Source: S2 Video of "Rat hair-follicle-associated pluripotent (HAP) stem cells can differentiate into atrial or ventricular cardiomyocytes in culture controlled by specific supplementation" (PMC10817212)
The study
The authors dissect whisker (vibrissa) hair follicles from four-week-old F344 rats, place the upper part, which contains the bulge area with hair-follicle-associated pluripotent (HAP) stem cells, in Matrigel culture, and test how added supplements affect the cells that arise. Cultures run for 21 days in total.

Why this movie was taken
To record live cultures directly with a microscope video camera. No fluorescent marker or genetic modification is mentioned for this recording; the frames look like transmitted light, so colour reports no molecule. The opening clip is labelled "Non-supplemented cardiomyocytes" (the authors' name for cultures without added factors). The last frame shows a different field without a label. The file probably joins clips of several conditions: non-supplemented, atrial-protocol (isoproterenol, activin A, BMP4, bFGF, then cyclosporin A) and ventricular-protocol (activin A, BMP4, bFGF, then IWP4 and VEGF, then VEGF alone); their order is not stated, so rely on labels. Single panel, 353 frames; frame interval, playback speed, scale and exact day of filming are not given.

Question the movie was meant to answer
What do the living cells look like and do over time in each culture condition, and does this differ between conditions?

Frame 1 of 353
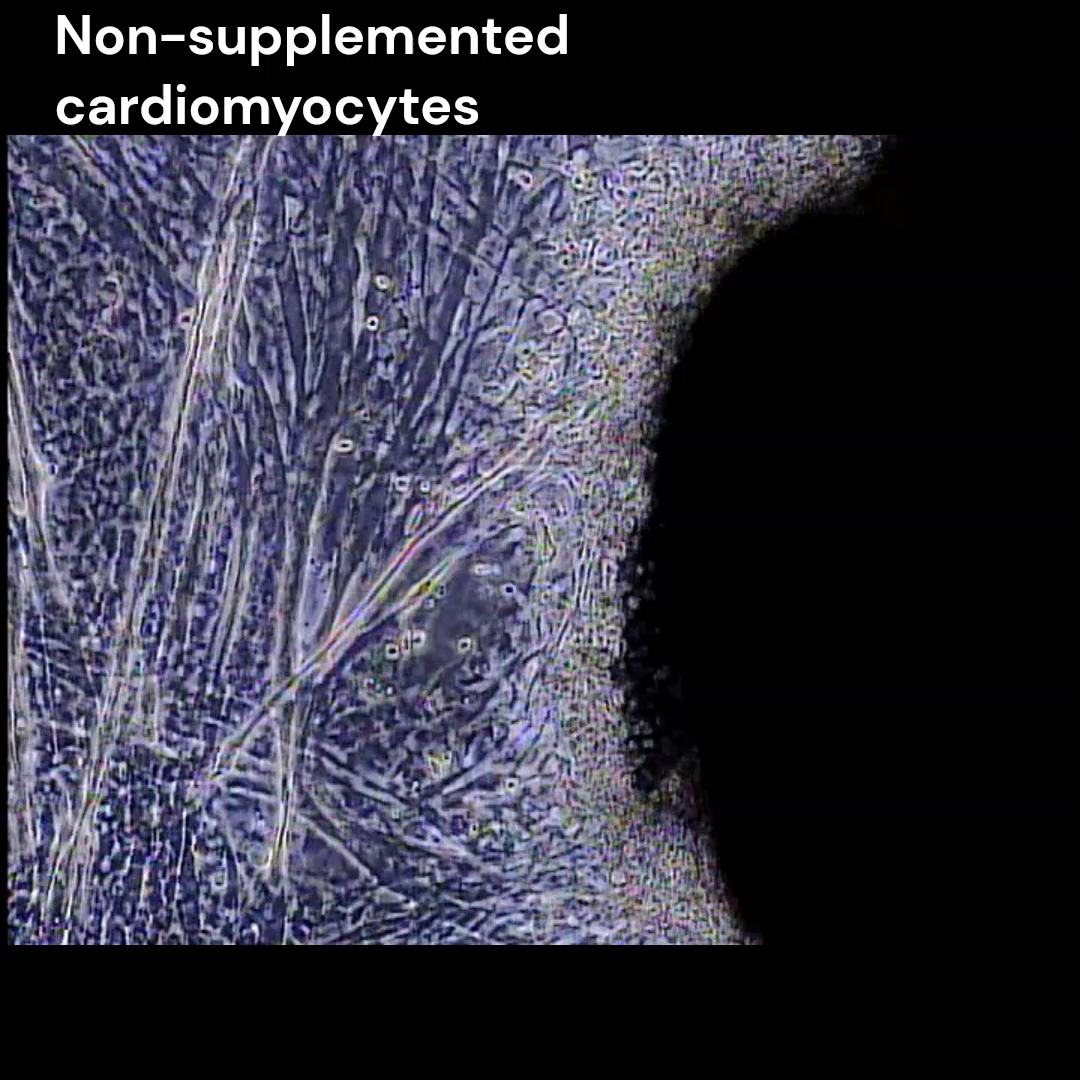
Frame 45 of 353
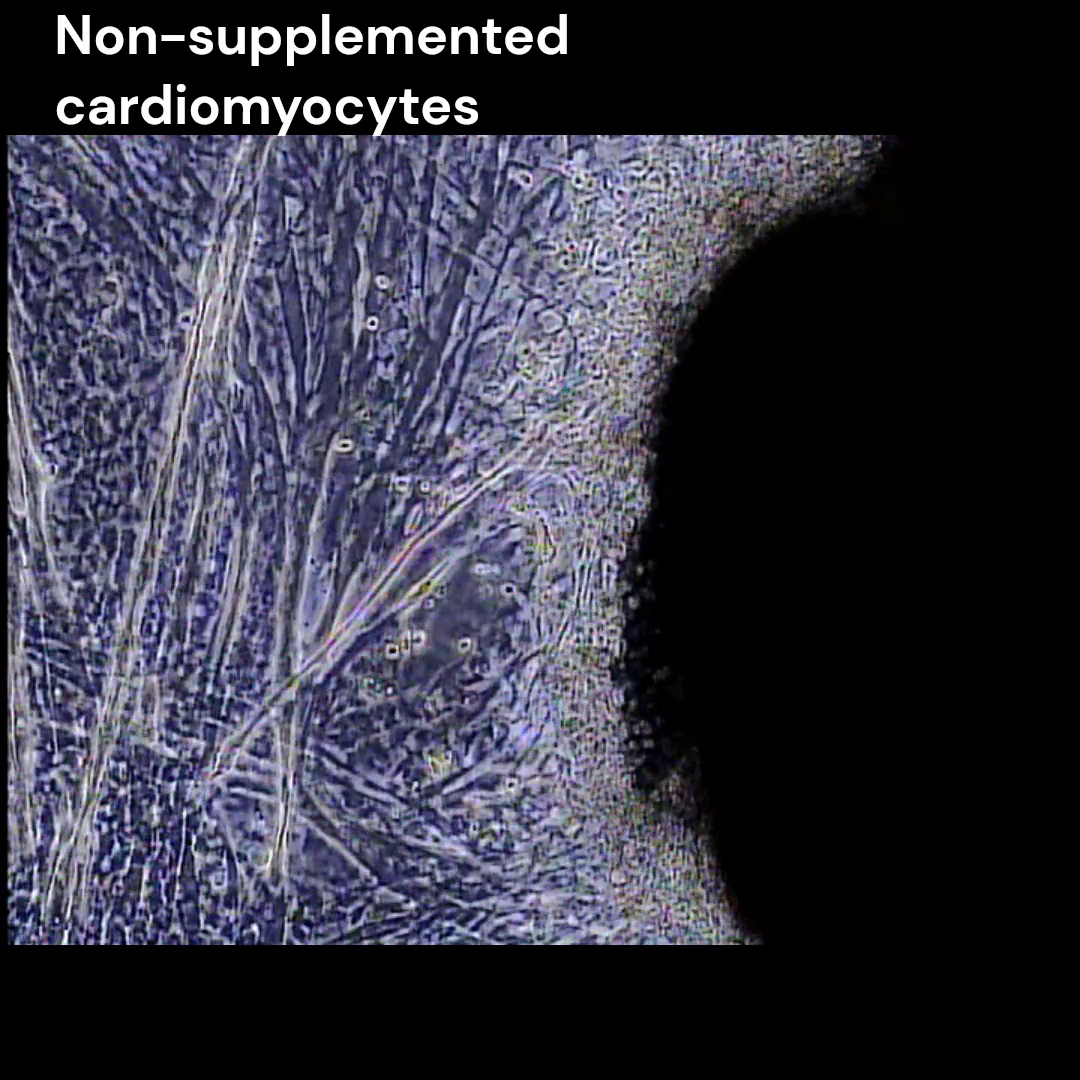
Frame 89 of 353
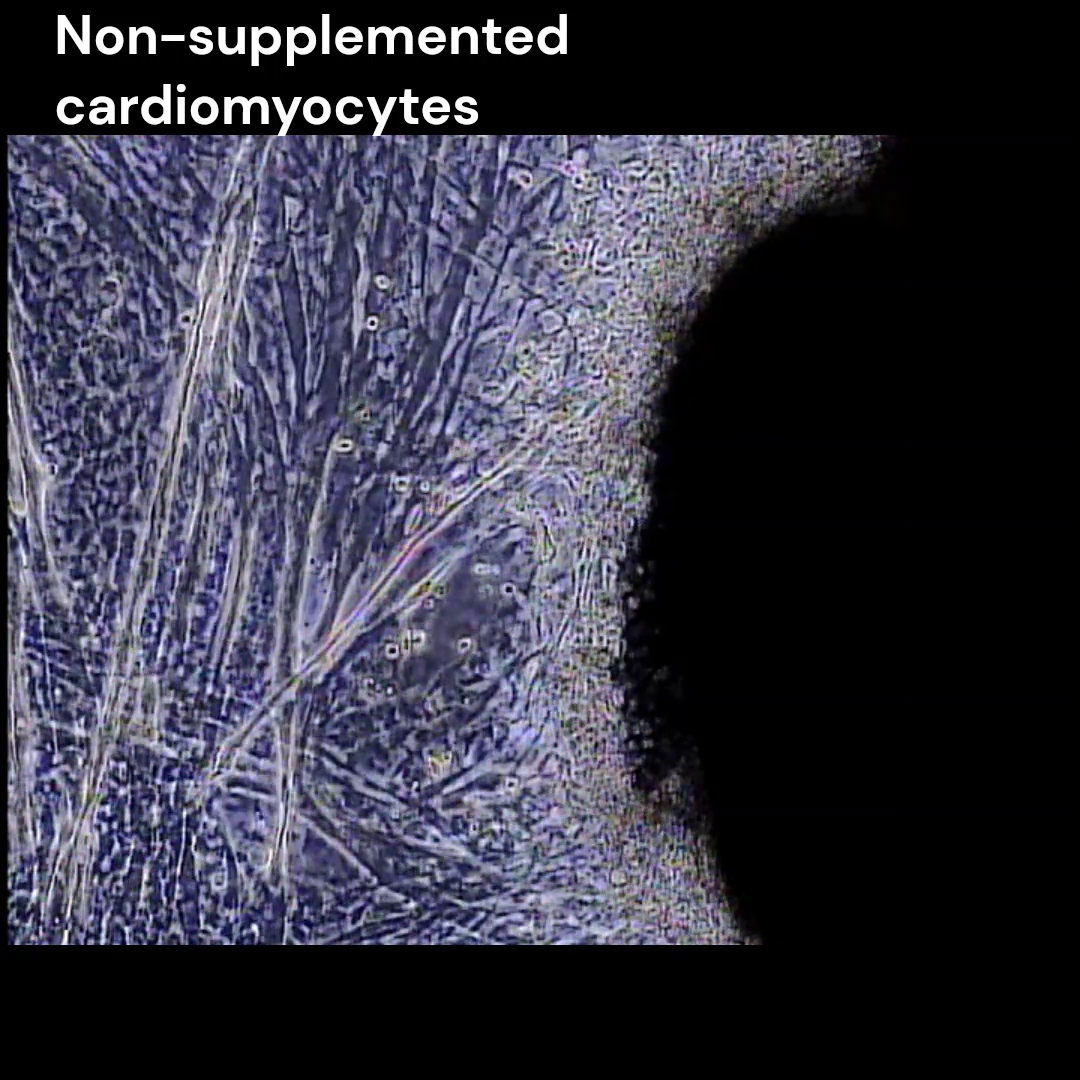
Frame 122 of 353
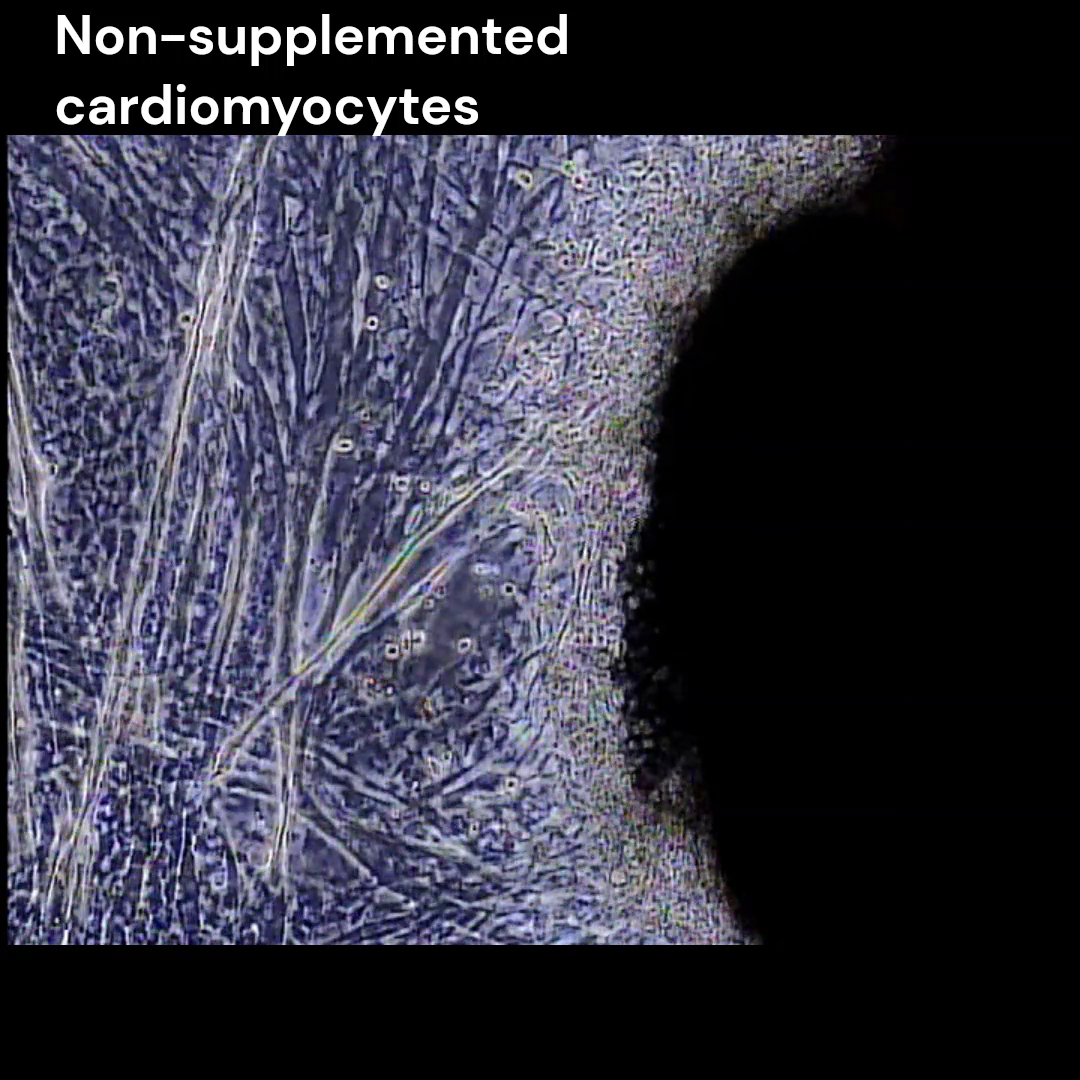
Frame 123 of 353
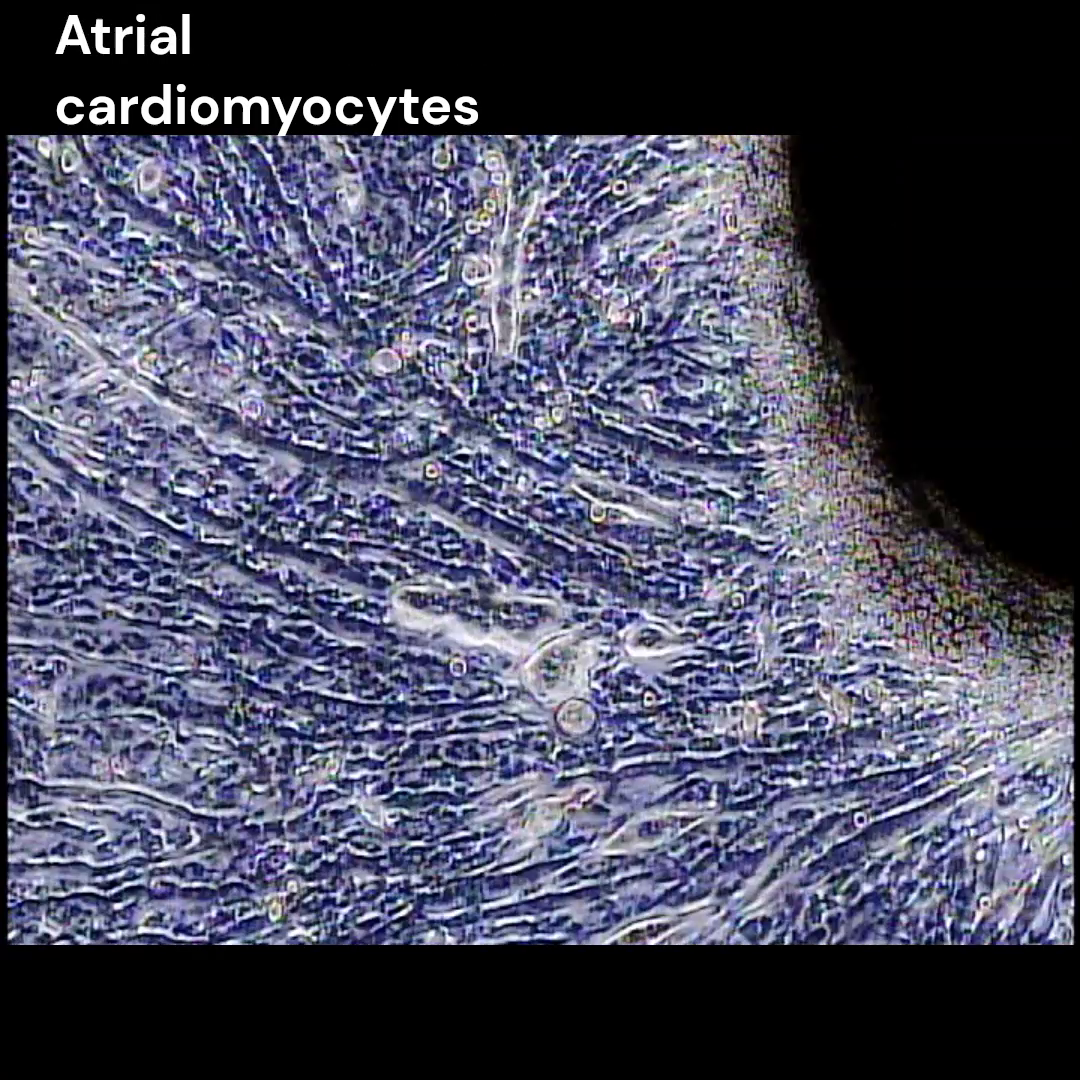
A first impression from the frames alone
Twitching skeletal myotubes from whisker muscle remain a possible source of the movement. Frames: fast twitches occur in every condition, also without supplements. They are concentrated near the explant, and adjacent parts often keep separate time; the atrial-protocol field also contains thick bright-edged tube-like bodies. Established knowledge: rat whisker follicles have striated intrinsic muscles attached, muscle precursors can be carried along in explants, and cultured myotubes can twitch spontaneously and show cross-striations. Striations of about 2.5 µm therefore do not separate cardiac from skeletal muscle. Against it: the atrial-protocol outgrowth contracts in several groups within a frame at regular intervals, which is easier to explain with cardiac coupling. Myotube origin is inference; the movie shows neither nuclei nor markers.

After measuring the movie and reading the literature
Beating "heart cells" could be skeletal muscle fibres
Twitching fibres grown from rat whisker follicles share several features with skeletal muscle fibres, but the test that would tell them from heart cells was not reported and cannot be done on the movies.

The decisive tests come first, because they are missing. Whether these beating cells are heart-like or skeletal needs MyoD or myogenin staining, nuclei counted per fibre, muscle-free follicles, or drug tests during filming. None is reported and none can be run on the files.

Whisker follicles are moved by striated muscle, so the question is fair. Twitching is present in 3 of 3 clips. In the non-supplemented clip it is very small but reproducible, and two groups at the follicle edge are uncorrelated (r=0.007, 3 of 13 events shared). In the ventricular-protocol clip, a strand and the neighbouring mass beat at 12.2 and 12.8 frames with no fixed phase. The phase drifts for six beats and then turns back, so loose coupling remains possible. The atrial-protocol clip goes the other way: sites across the field share one rhythm, and an upper group keeps that rhythm while the main group skips beats. Separate timing therefore holds in 2 of 3 clips, one field each.

Shape gives some support for skeletal muscle. One ventricular-protocol fibre in S1 is a straight tube, 17.5 µm wide, with a 2.9-3.1 µm repeat. That is long for a relaxed heart sarcomere, but it is one fibre and depends on the printed scale bar. Fig 2 shows long fibres with nuclei seemingly in rows; I did not count them and a projection cannot prove fusion. The authors saw no intercalated discs by electron microscopy.

Several results go against this reading. Troponins I and T appear in all conditions, and MLC2a and MLC2v each appear only with the matching protocol. MLC2a is the hardest to reconcile with skeletal fibres. Fig 3b shows one-nucleus profiles with beta-catenin spots, some fibres look forked, and the follicles were cleaned. Two of the arguments are weaker than they look: muscle-derived stem cell tissue can carry cardiac troponins and beat, and rat myotubes can fire together.

I put skeletal or myotube origin at about 50%, cardiomyocytes at 30%, a mixture at 17%. The nearest opened paper (PMC3984572) already shows the general overlap. What is left is its application to whisker-follicle cultures, where I found no paper raising it, though the group's earlier cardiomyocyte papers were not read. This is a new case of a known kind, and an untested one. The bright bodies in the atrial field may be clumps or debris.

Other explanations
Cardiomyocytes from HAP stem cells, as claimed: about 30%. For: cTnI/cTnT, selective MLC2a and MLC2v, mitochondria beside sarcomeres, beta-catenin contacts, calcium waveforms, atrial-clip locking. Against: unlocked timing in 2 of 3 clips (immature, poorly joined heart cells could also do this), about 3 µm repeat in 1 fibre, no discs by TEM; qPCR covers only MLC2a, MLC2v and GAPDH.
Mixture of skeletal and heart-like cells, differing by condition: about 17%. For: atrial clip locks, the other two do not; atrial alone has MLC2a. Against: fibre shape is broadly alike in Fig 2. One field per condition cannot separate this.
Smooth muscle: about 2%. Clear sarcomeres argue against it.
Imaging artefact for the main signals: about 1%. Different timing within one frame and a quiet far field argue against stage motion; codec flicker explains the 2-frame alternation.
Passive drag: surely contributes and may inflate apparent synchrony in the atrial and ventricular clips; it does not explain two beat trains in one field.

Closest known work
Nearest opened paper: PMC3984572 (passages). Human skeletal-muscle-derived stem cells form spontaneously beating tissue with cTnI, cTnT, Cx43, Nkx2.5 and MyoD and an isoproterenol response. Same: cardiac markers and beating from skeletal lineage. Differs: human engineered tissue from a known muscle source. Left as new: only the application to whisker-follicle HAP cultures, as an untested alternative with timing and shape data.
PMC10817212 (source, full text): same cultures, interpreted as cardiac.
PMC5095645 (passages): rat myotubes contract spontaneously with partly synchronous potentials and may bifurcate; made as a skeletal culture.
PMC1074813: editorial on beating cells from skeletal muscle; cites H9c2 as cells isolated for cardiac markers that behave as skeletal myoblasts.
PMC11942180 (passages): muscle-derived beating clusters that are Nkx2.5-positive and MyoD-negative, i.e. a muscle source need not mean myotubes.
PMC11996717 (passages): intrinsic whisker muscles; rat statement is cited there, slings shown in seal.
Abstract only: PMC7810870 (beating cells from adipose stroma), PMC6828975 (skin muscle regeneration).
Ten searches found no paper raising this for HAP cultures; earlier HAP cardiomyocyte papers cited by the source (its refs 9, 12, 13) were not read.

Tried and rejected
Separate timing in all clips: rejected, atrial is locked. Free-running independence in the ventricular clip: not proven, relative phase reverses after beat 6. 'Synchrony argues for heart cells': weakened by rat myotube cultures. ICA event lists were unreliable; replaced by region traces. Static-region control was not clean: weak periodicity at 6.3 and 13.1 frames in the atrial and ventricular far field, matching the beat (drag or compression); far-field timing is not used. Non-supplemented periodicity is weak, near 6 frames (power ratios 4.6 and 12.5), while its static region peaks at 5.6 frames, so its periods are not used, only the lack of correlation. S1 atrial fibres: four of five patches share most events, a lower patch gave four events that mostly differ, at noise-limited threshold; no claim. Atrial striation spacing, shortening during the twitch, and figure-based scale check: attempted, no output. Real-time rates: playback speed unknown.

